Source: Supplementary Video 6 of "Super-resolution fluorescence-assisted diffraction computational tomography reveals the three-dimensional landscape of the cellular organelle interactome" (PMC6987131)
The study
The authors build a dual-mode microscope, SR-FACT. It combines label-free three-dimensional optical diffraction tomography (ODT), which maps refractive index, with two-dimensional super-resolution fluorescence imaging (Hessian structured illumination microscopy, SIM). They use it on living cells.

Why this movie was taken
It is one of a series in which a live COS-7 cell carrying one fluorescent organelle marker is imaged by both modes. Here the dye is LysoView 488, an indicator of acidic late endosomes/lysosomes. Left: LysoView fluorescence (SIM, grey). Middle: ODT, in grey; brighter means higher refractive index (scale bar of Δn, -0.013 to 0.027). Right: overlay, fluorescence in red on ODT. The supplement's timings (ODT 1.22 s, SIM 0.27 s, pause 3.51 s) give about 5 s per cycle. The printed clock, apparently min:s, reads 00:00 in the first frame and 04:35 in the last. The first frame is a wide view (scale bar 5 µm), the last an enlarged view (1 µm). No drug or other treatment is stated.

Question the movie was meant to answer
Which structures in the label-free image, if any, correspond to the LysoView signal over time?

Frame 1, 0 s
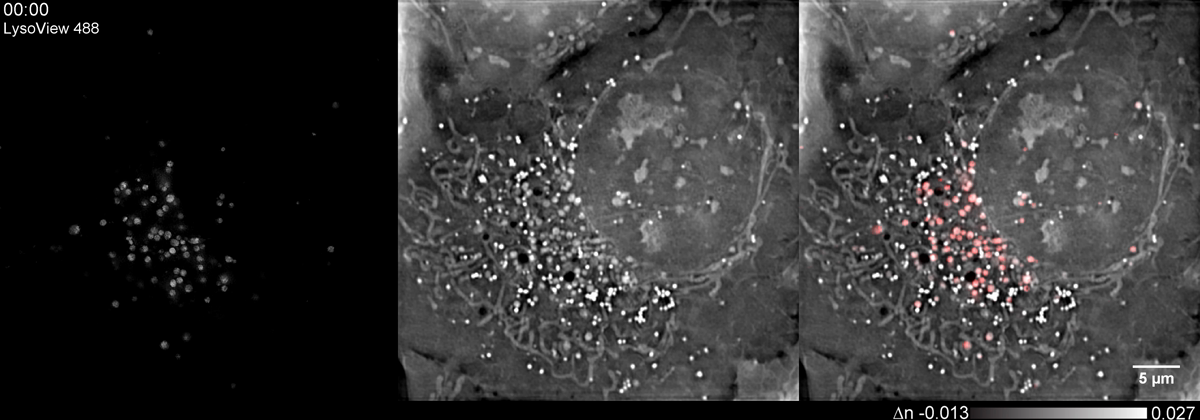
This COS-7 cell sorts degradation, fat storage and respiration into separate organelles, and LysoView picks out the degradative set. Late endosomes and lysosomes acidify because their V-ATPase pumps in protons, and dyes of this type accumulate in the acidic lumen. In other cells, dynein carries these organelles along microtubules toward the nucleus and kinesins carry them outward, while they fuse and exchange contents with endosomes and autophagosomes. Refractive index instead reports how concentrated the contents are, mainly protein and lipid.

At the start, most acidic organelles are clustered beside the nucleus, probably around the microtubule-organizing centre, with a few scattered outward. LysoView mostly coincides with round bodies of intermediate refractive index, some with a ring-like signal. The smaller, optically densest granules are largely unlabelled; they are probably lipid droplets, whose neutral lipid is highly refractive and not acidic. The low-index round vacuoles among the lysosomes also lack signal, so they are watery compartments not detectably acidic by this dye. Thread-like mitochondria spread through the surrounding cytoplasm, and the nucleus contains dense bodies, probably nucleoli.

One time point cannot exclude chance overlap in such a crowded region. The test is whether each LysoView signal travels with the same label-free body.

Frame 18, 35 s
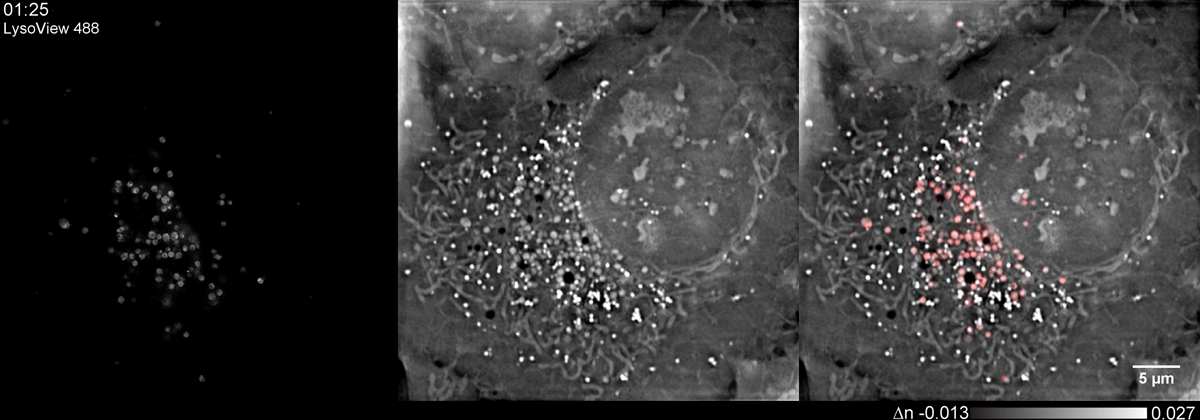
The acidic organelles keep reshuffling within the cluster beside the nucleus, and LysoView passes the co-movement test where individual bodies can be followed. By the printed clock this took 85 s. The clearest case is a large, lone lysosome on the cluster's outer side: it lingers until 00:45, jumps about 2 µm outward within one 5 s interval, stays put for about 25 s, then steps back about 0.8 µm by 01:20, with dye and intermediate-index body together. The nucleoli barely move, so this is not drift of the whole cell. A fast step of about 0.4 µm/s between long pauses suggests motor-driven runs separated by tethering or crowding, but images 5 s apart cannot identify the motor.

The very dense granules regroup below the cluster and remain largely unlabelled, supporting a separate, probably lipid-droplet, population. The large watery vacuole persists without filling with dye, even with lysosomes pressed against it. Another low-index vacuole appears near the nucleus by 00:40 and persists; it may have swelled, formed by fusion or entered the focal plane. Total acidic content shows no clear trend.

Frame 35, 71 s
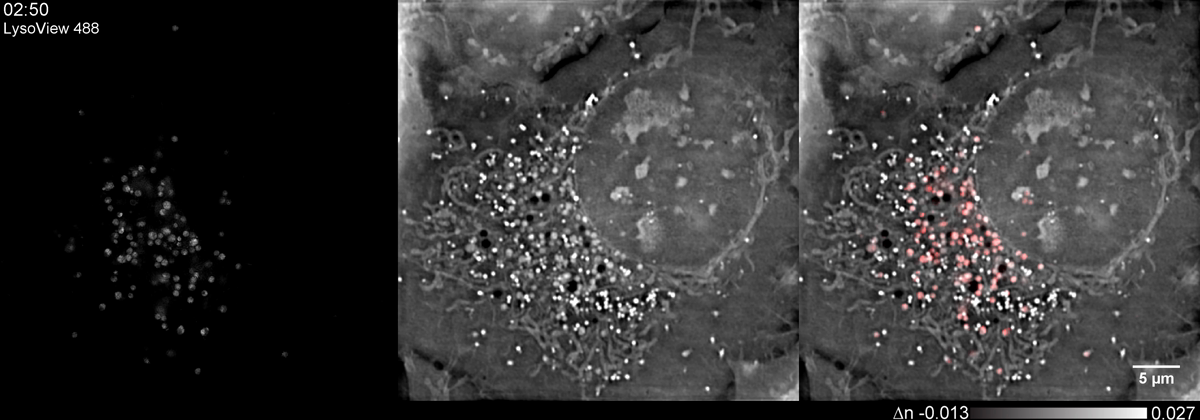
Watery, low-index vacuoles become more prominent within and beside the lysosome cluster over these 85 s of printed time. Several enlarge or come into focus: a close pair on the outer side, a group in the upper cluster and, by 02:50, another near the nuclear edge. None shows a LysoView-filled lumen, even with lysosomes against it, so they still look like a separate, not detectably acidic compartment. Fluid uptake, endosome fusion or osmotic swelling could produce this, and imaging stress is possible; a focal shift could account for some.

The lone outer lysosome steps just over 1 µm by 01:35, then creeps along the cluster's flank to about 3 µm from its start by 02:20, dye and label-free body together at first. Between 01:55 and 02:05, while it is still moving, its dye falls to about a quarter, and its refractive-index contrast weakens by 02:10. Losing both suggests that it sinks out of the imaged plane rather than losing its acidity. A few lysosomes overlying or underlying the nucleus barely move, probably confined there. The densest granules below the cluster regroup from clumps into a band along the nucleus, still largely unlabelled, which suggests lipid droplets moving along shared tracks or being crowded together.

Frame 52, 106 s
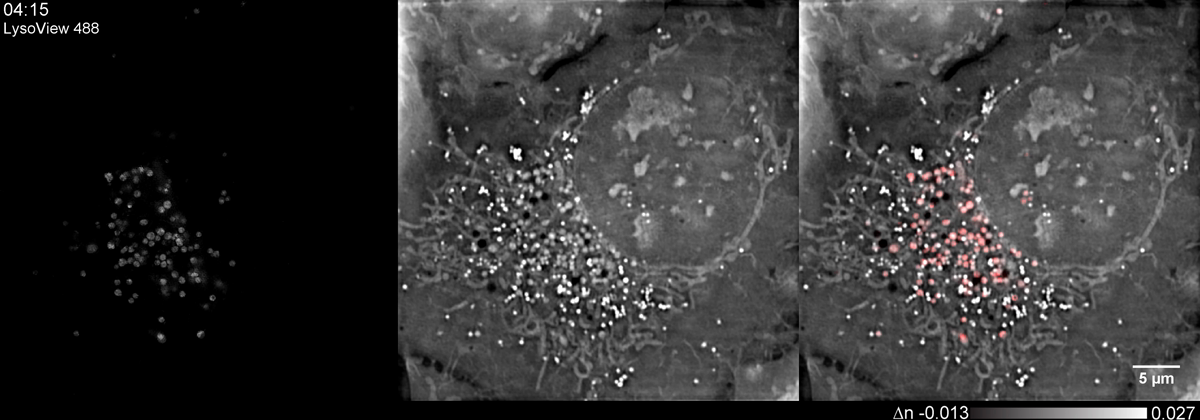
The dense, probably lipid-droplet granules reorganize more than the acidic organelles do over these 85 s of printed time. On the cluster's upper side, scattered granules thin out while a tight clump appears by 03:30 and persists to 04:15; another clump sits against the nuclear edge. Meanwhile the band below the cluster loosens into smaller groups. The upper clump carries no evident LysoView, so these granules gather separately from the lysosomes. Transport toward a common site or tethering could do this; the clumps still resolve into granules, so nothing shows fusion.

The lysosomes shuffle locally without clear net spread. One beside the outer vacuole pair stays put, then between 03:45 and 04:00 moves nearly 2 µm to the vacuoles' other side, dye and pale body together: another co-movement test passed. That pair stays unlabelled. Vacuoles at the cluster's lower edge shift and look smaller by 04:15, with LysoView overlapping their edges; shrinkage, lysosomes crossing above or below, or defocus could explain this, and fusion is not shown.

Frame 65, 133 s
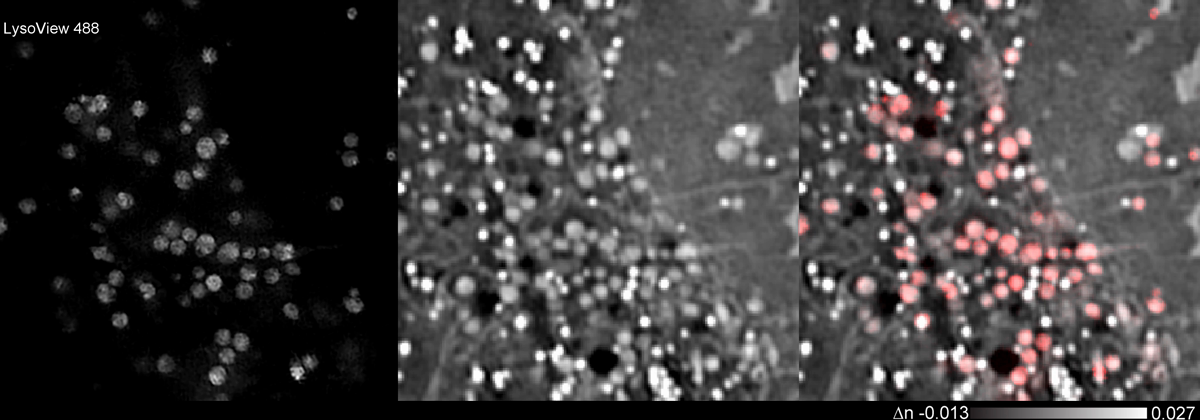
Over the last 20 s of printed time, the acidic organelles keep jostling locally, with no clear net movement and no clear change in LysoView content. The dense upper clump, probably lipid droplets, stays unlabelled and tightens. Each of two vacuole pairs loses one prominent member: the upper-cluster pair between 04:25 and 04:30, as a LysoView-positive body arrives at the lost vacuole's place, and the outer pair between 04:30 and 04:35. The remaining vacuoles enlarge little, which argues against simple merging of each pair; collapse or loss of focus could look alike.

The enlarged view carries no clock, and its organelles hold their positions as magnification increases. Their arrangement matches the wide view at 00:20, so the recording has returned to a still from that moment and shows no sudden rearrangement after 04:35.

It does sharpen the identification: LysoView fills round, intermediate-index bodies, consistent with dye trapped in protein-rich acidic lumens; its mottling may be reconstruction noise. The small densest granules remain mostly unlabelled, as do vacuole interiors despite adjoining lysosomes. A pale, irregular body within the nuclear outline also lacks evident dye; it held its place and shape through the wide view, so it is probably a nucleolus. Intermediate index therefore suggests, but does not prove, a lysosome.

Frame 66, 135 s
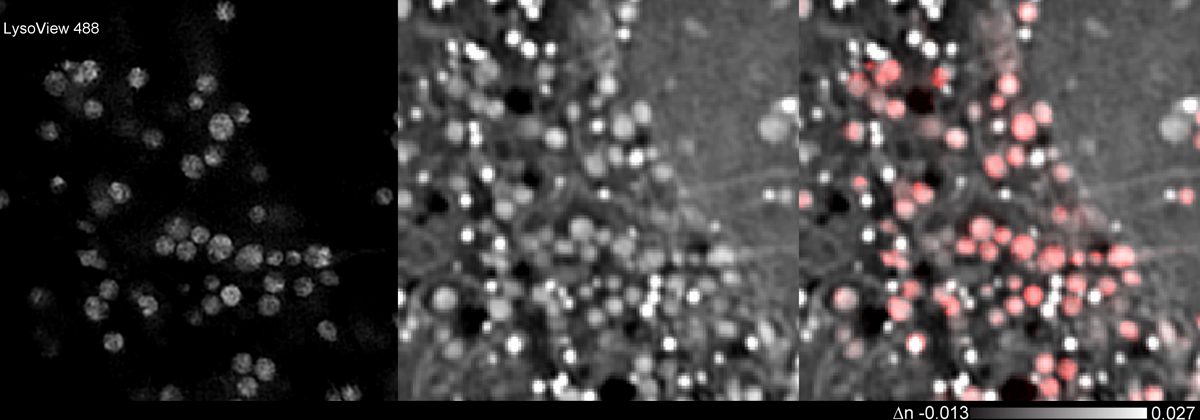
The cell shows no visible change here: every lysosome, dense granule and vacuole keeps its neighbours while only the magnification grows, as expected of one enlarged still from 00:20. It therefore adds nothing about dynamics, acidity or fusion.

It does show that the acidic organelles are not uniform. LysoView brightness and refractive index vary separately from body to body, so some lysosomes are probably richer in protein or membrane, and others more acidic or better loaded with dye; different depths could also contribute. Several lysosomes form a row pointing toward the nucleus, perhaps along a shared cytoskeletal track, though a still cannot show transport. One dense granule near the cluster's lower outer edge lies within a LysoView-positive disc. The dye fills the disc and is strongest at its centre, so the apparent rim in the overlay arises only because the very dense granule masks the dye. A lipid droplet above or below a lysosome could look like this, as could a lysosome with a very dense core, so the match between index and identity is strong but not absolute.

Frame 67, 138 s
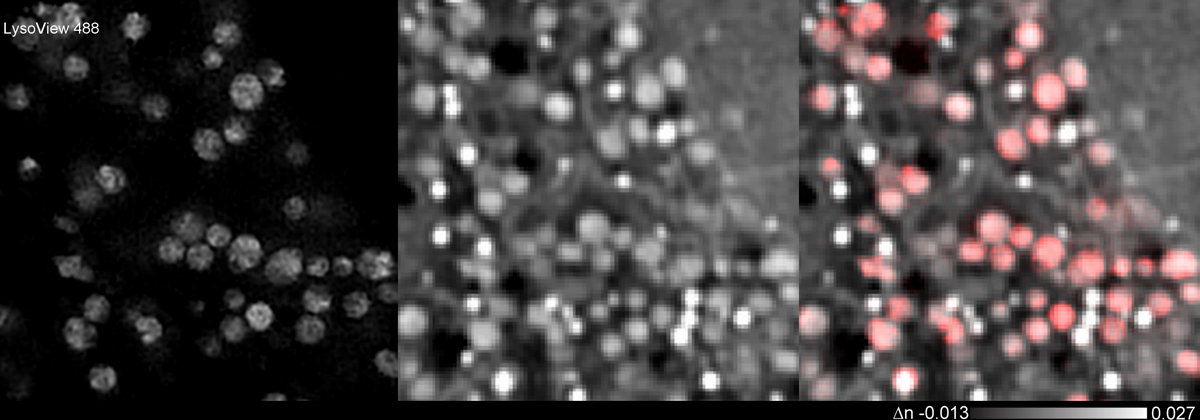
The cell again shows no visible change: lysosomes, dense granules and vacuoles all keep their neighbours as the magnification rises, so this is the same 00:20 still, and it says nothing about movement or acidification. The dense granule within a LysoView-filled disc looks the same, but that is the same moment seen again, not evidence of a stable association.

The enlargement does show how closely the compartments are packed. Several lysosomes touch in a small group yet keep separate, rounded outlines. In other cells such contacts can precede tethering, content exchange or fusion, but none of these can be read from a still. Just outside this group, a few paler bodies of modest refractive index carry little or no LysoView. They could be less acidic endosomes, lysosomes mostly out of the fluorescence plane, or mitochondria seen end-on. Intermediate index therefore suggests a lysosome without being sufficient to identify one; round shape and dye together are the stronger criterion.

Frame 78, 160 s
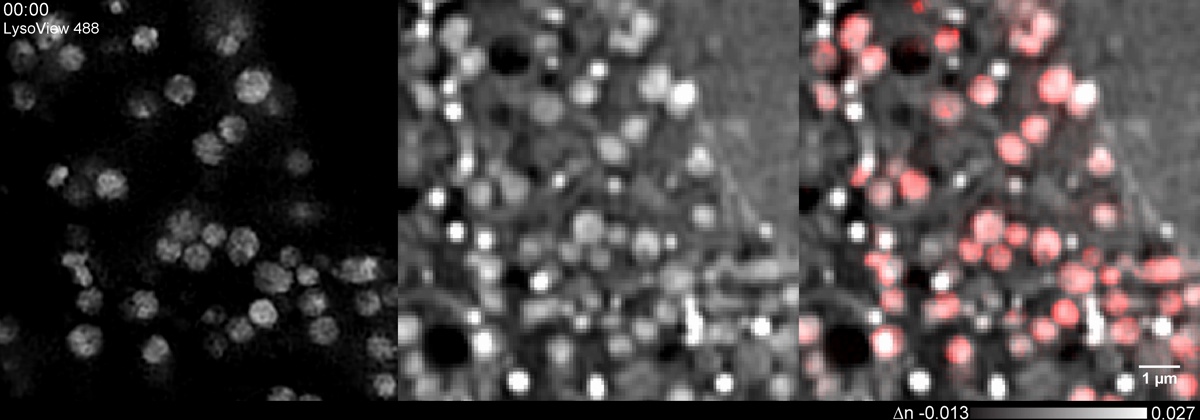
The recording has gone back to its beginning: the clock now reads 00:00 in the enlarged view. The still matched 00:20 of the wide view, so it shows the same cell 20 s after this moment, and differences between the two report movement over that time.

What persists is informative. The small group of touching lysosomes has nearly the same arrangement and separate outlines at both times, and so does a pair between it and the nucleus. Neighbouring lysosomes can therefore hold position for at least 20 s, by tethering or crowding, without merging. Around them, other lysosomes and dense granules are placed differently, so mobility varies within one small region.

LysoView again fills mostly round, intermediate-index bodies, while most of the densest granules and the vacuole interiors remain unlabelled, including a large vacuole beside labelled bodies. A dense granule within a dye-filled body lies against this vacuole, about 1 µm from the comparable granule in the still; the two cannot be assumed to be the same, so a lasting droplet–lysosome contact remains unproven.

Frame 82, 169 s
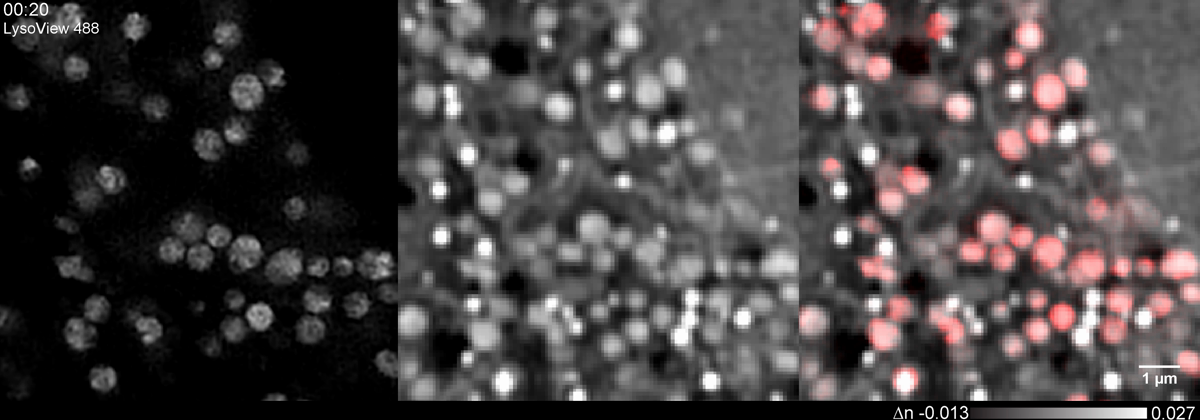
Over these 20 s of printed time, lysosomes and the dense, probably lipid-droplet granules meet and part as separate bodies. Near the nucleus, a dense granule overlapping a lysosome moves almost 1 µm away by 00:05, leaving the LysoView-positive body behind. Another granule starts against a lysosome, and the two separate to about 1.5 µm. Beside the large vacuole, the granule lying within a dye-filled body at 00:00 slips off it by 00:15, and the dye stays with the lysosome. Conversely, a LysoView-positive body moves about 1.3 µm between 00:10 and 00:15 onto a previously unlabelled granule at the cluster's lower edge. The 00:20 image is the earlier still, so this overlap had lasted only about 5 s when the still was taken. Overlap or brief contact can therefore explain such pairs, which weakens the dense-core lysosome explanation without revealing any exchange.

The touching lysosomes and the neighbouring pair stay together, supporting tethering or crowding, while others line up in a beaded row toward the nucleus, perhaps on a shared track. One faint lysosome loses dye and label-free contrast together, probably by leaving focus. The large vacuole looks smaller and another appears beside a lysosome; focus could explain both, and neither fills with LysoView.

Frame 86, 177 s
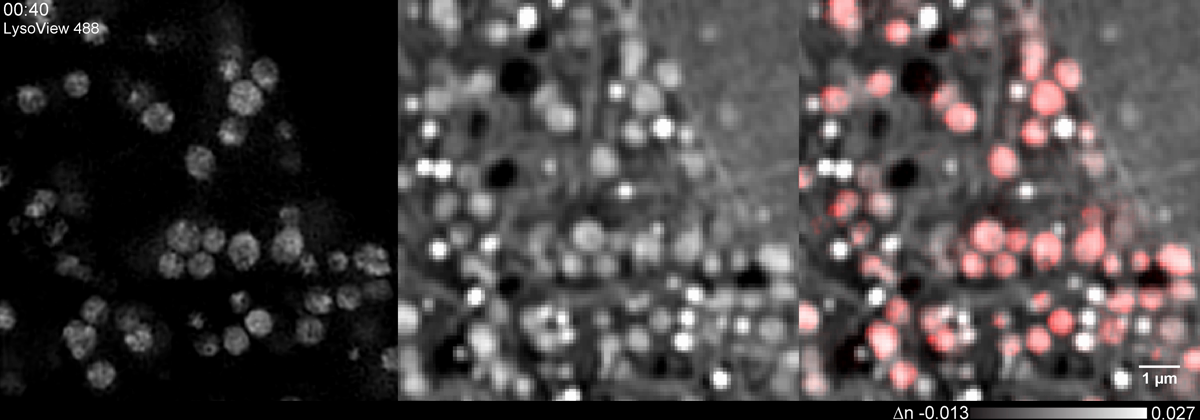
Lysosomes and the dense, probably lipid-droplet granules again separate after close apposition. Between 00:30 and 00:35 the dense granule disappears from over the LysoView-filled disc at the cluster's lower edge, while the acidic body stays. This supports overlap or brief contact over a lysosome with a dense core. Farther out, two granules close from about 1 µm to less than half that, while another close pair spreads apart; both pairs remain separate bodies, so there is no sign of fusion.

A watery vacuole beside a lysosome pair becomes larger and rounder as one lysosome loses contact with it, then elongates by 00:40. Swelling could explain this, but so could a covering lysosome moving off or a focal change. By 00:40 another vacuole appears in the row leading to the nucleus. Neither fills with LysoView. Above them, a faintly labelled body and a brighter lysosome come into contact but keep separate outlines. The touching group still holds together, reinforcing tethering or crowding.

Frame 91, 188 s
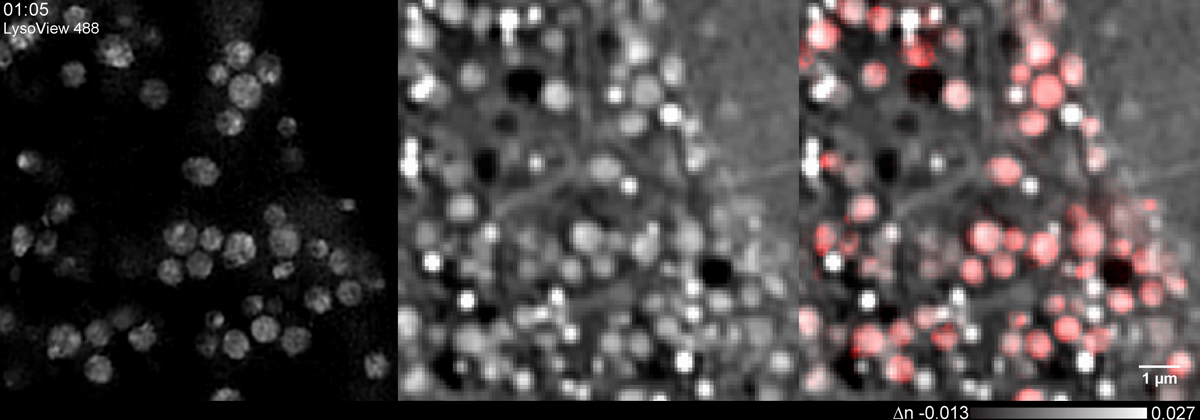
One acidic lysosome works its way round a watery vacuole instead of filling it. Between 00:40 and 01:00 it moves from the vacuole's lower flank to its upper side, while its partner stays near the lower edge. At 01:00 LysoView partly overlies the dark vacuole, probably because the two are stacked in depth or moved between the exposures; by 01:05 the lumen is still largely unlabelled. A neighbouring vacuole nearly vanishes around 00:50 and is distinct again by 01:05, which favours movement in and out of focus over collapse. In the row of lysosomes, another vacuole rounds up and shifts about 1 µm toward the touching group, still unlabelled.

Two dense, probably lipid-droplet granules rotate from side-by-side to end-to-end yet stay joined as a pair, consistent with tethering. A LysoView-positive body meets this pair, leaves and returns by 01:05. A thin strand, probably a mitochondrion, comes into view beside a lysosome that becomes oval, perhaps pulled or squeezed.

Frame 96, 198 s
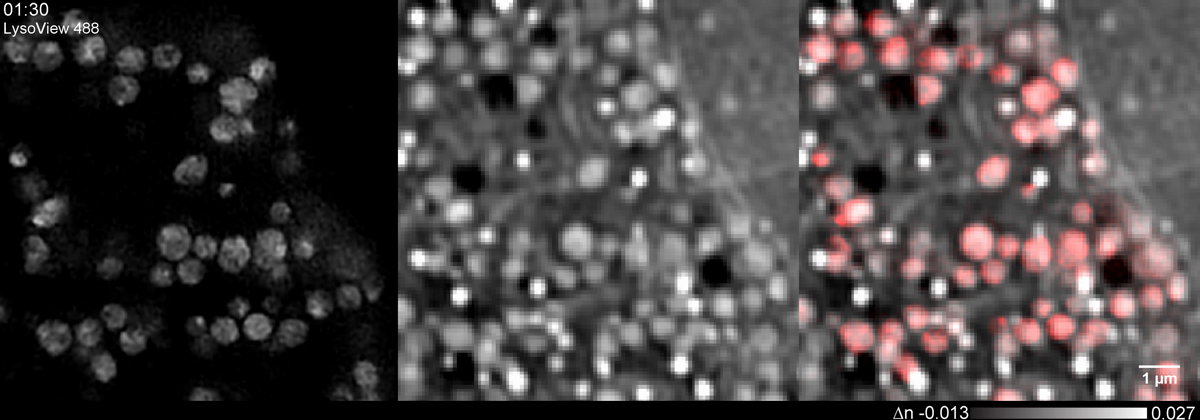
The acidic lysosomes keep making brief contacts without visibly merging. Below a watery vacuole on the far side from the nucleus, a LysoView-positive body climbs almost 1 µm and meets another lysosome by 01:30; stacking, docking or early fusion would look alike here. At the uppermost vacuole, one lysosome slides from its flank over its shoulder by 01:20 and is back on the flank by 01:30, with a row of others now gathered above; it stays a separate body throughout.

That vacuole complicates the earlier reading: a faint LysoView ring lies within its outline from about 01:10 to 01:20. A weakly labelled lining could mark an endolysosomal compartment with dilute contents, though light from a lysosome at another depth remains possible. The lower vacuole blurs and sharpens again, consistent with focus changes, while a smaller one shifts about 0.7 µm.

The touching group holds its arrangement, again favouring tethering. The oval lysosome turns its long axis yet stays local, and neighbouring dense granules remain largely unlabelled.

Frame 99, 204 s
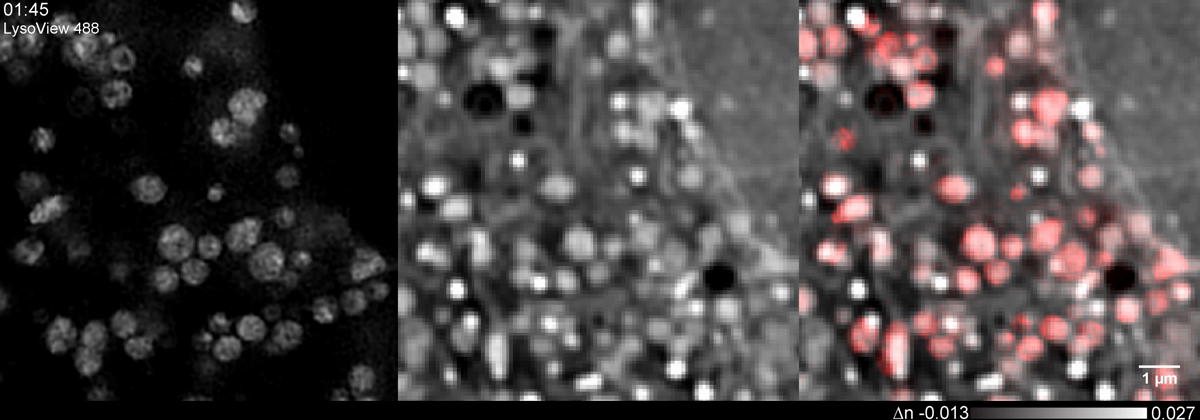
The oval lysosome now breaks away from its stretch of local turning and travels. From 01:30 to 01:45 it moves just over 1 µm away from the nucleus, about half of that in the last 5 s, with dye and label-free body together. At 01:45 its LysoView sits slightly ahead of the body, as expected if it moved between the two exposures. The late acceleration suggests release followed by motor-driven transport, though no track or motor is identified.

In the touching group, two lysosomes shift from side by side to overlapping diagonally, while the larger one and its small neighbours hold. Any tethering there is therefore local and flexible.

The uppermost vacuole becomes rounder and darker, and its faint LysoView ring reappears inside the outline while a lysosome stays on its flank. That strengthens the case for a weakly labelled lining, but not for a filled acidic lumen; out-of-plane light remains possible. The vacuole below it fades, perhaps by defocus.

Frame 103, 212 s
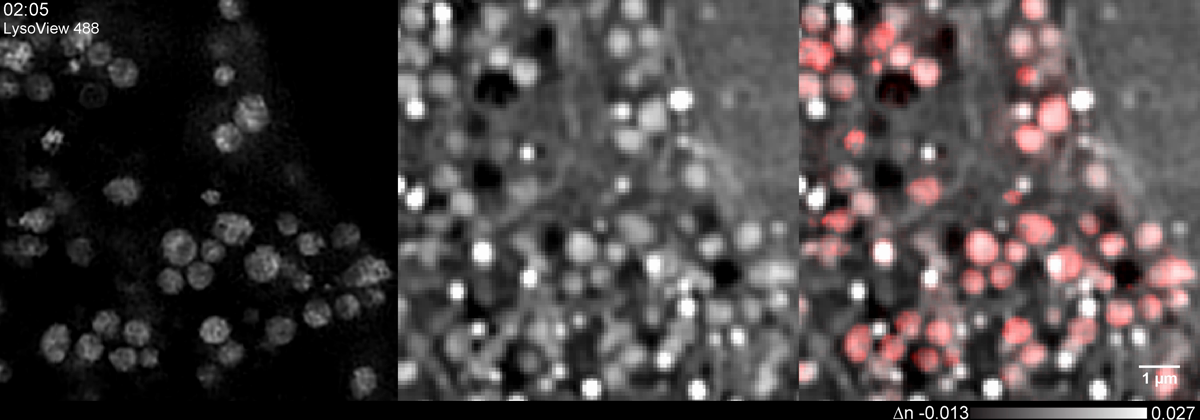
The travelling lysosome brakes. It covers about 0.8 µm farther from the nucleus by 01:55, mostly in the first 5 s, then stays local and becomes rounder, dye and label-free body together. A short run ending in a pause suggests motor detachment or tethering, though crowding could also stop it.

At the cluster's lower edge, a long refractive-index body resolves by 01:55 into rounded lysosomes and a separate dense granule. LysoView already shows two rounded, touching discs there at 01:45, and they then part, so overlapping organelles coming apart fits better than lysosome fission. Another dense granule likewise loses its LysoView overlap, again favouring a separate, probably lipid-droplet identity. Conversely, a small acidic body and a dense granule come together by 01:50 and stay paired, suggesting tethering without showing exchange.

The uppermost vacuole's faint LysoView ring shifts with it, strengthening the case for a weakly labelled lining. New or darker vacuoles beside the halted lysosome and the touching group remain unlabelled; that group holds together.

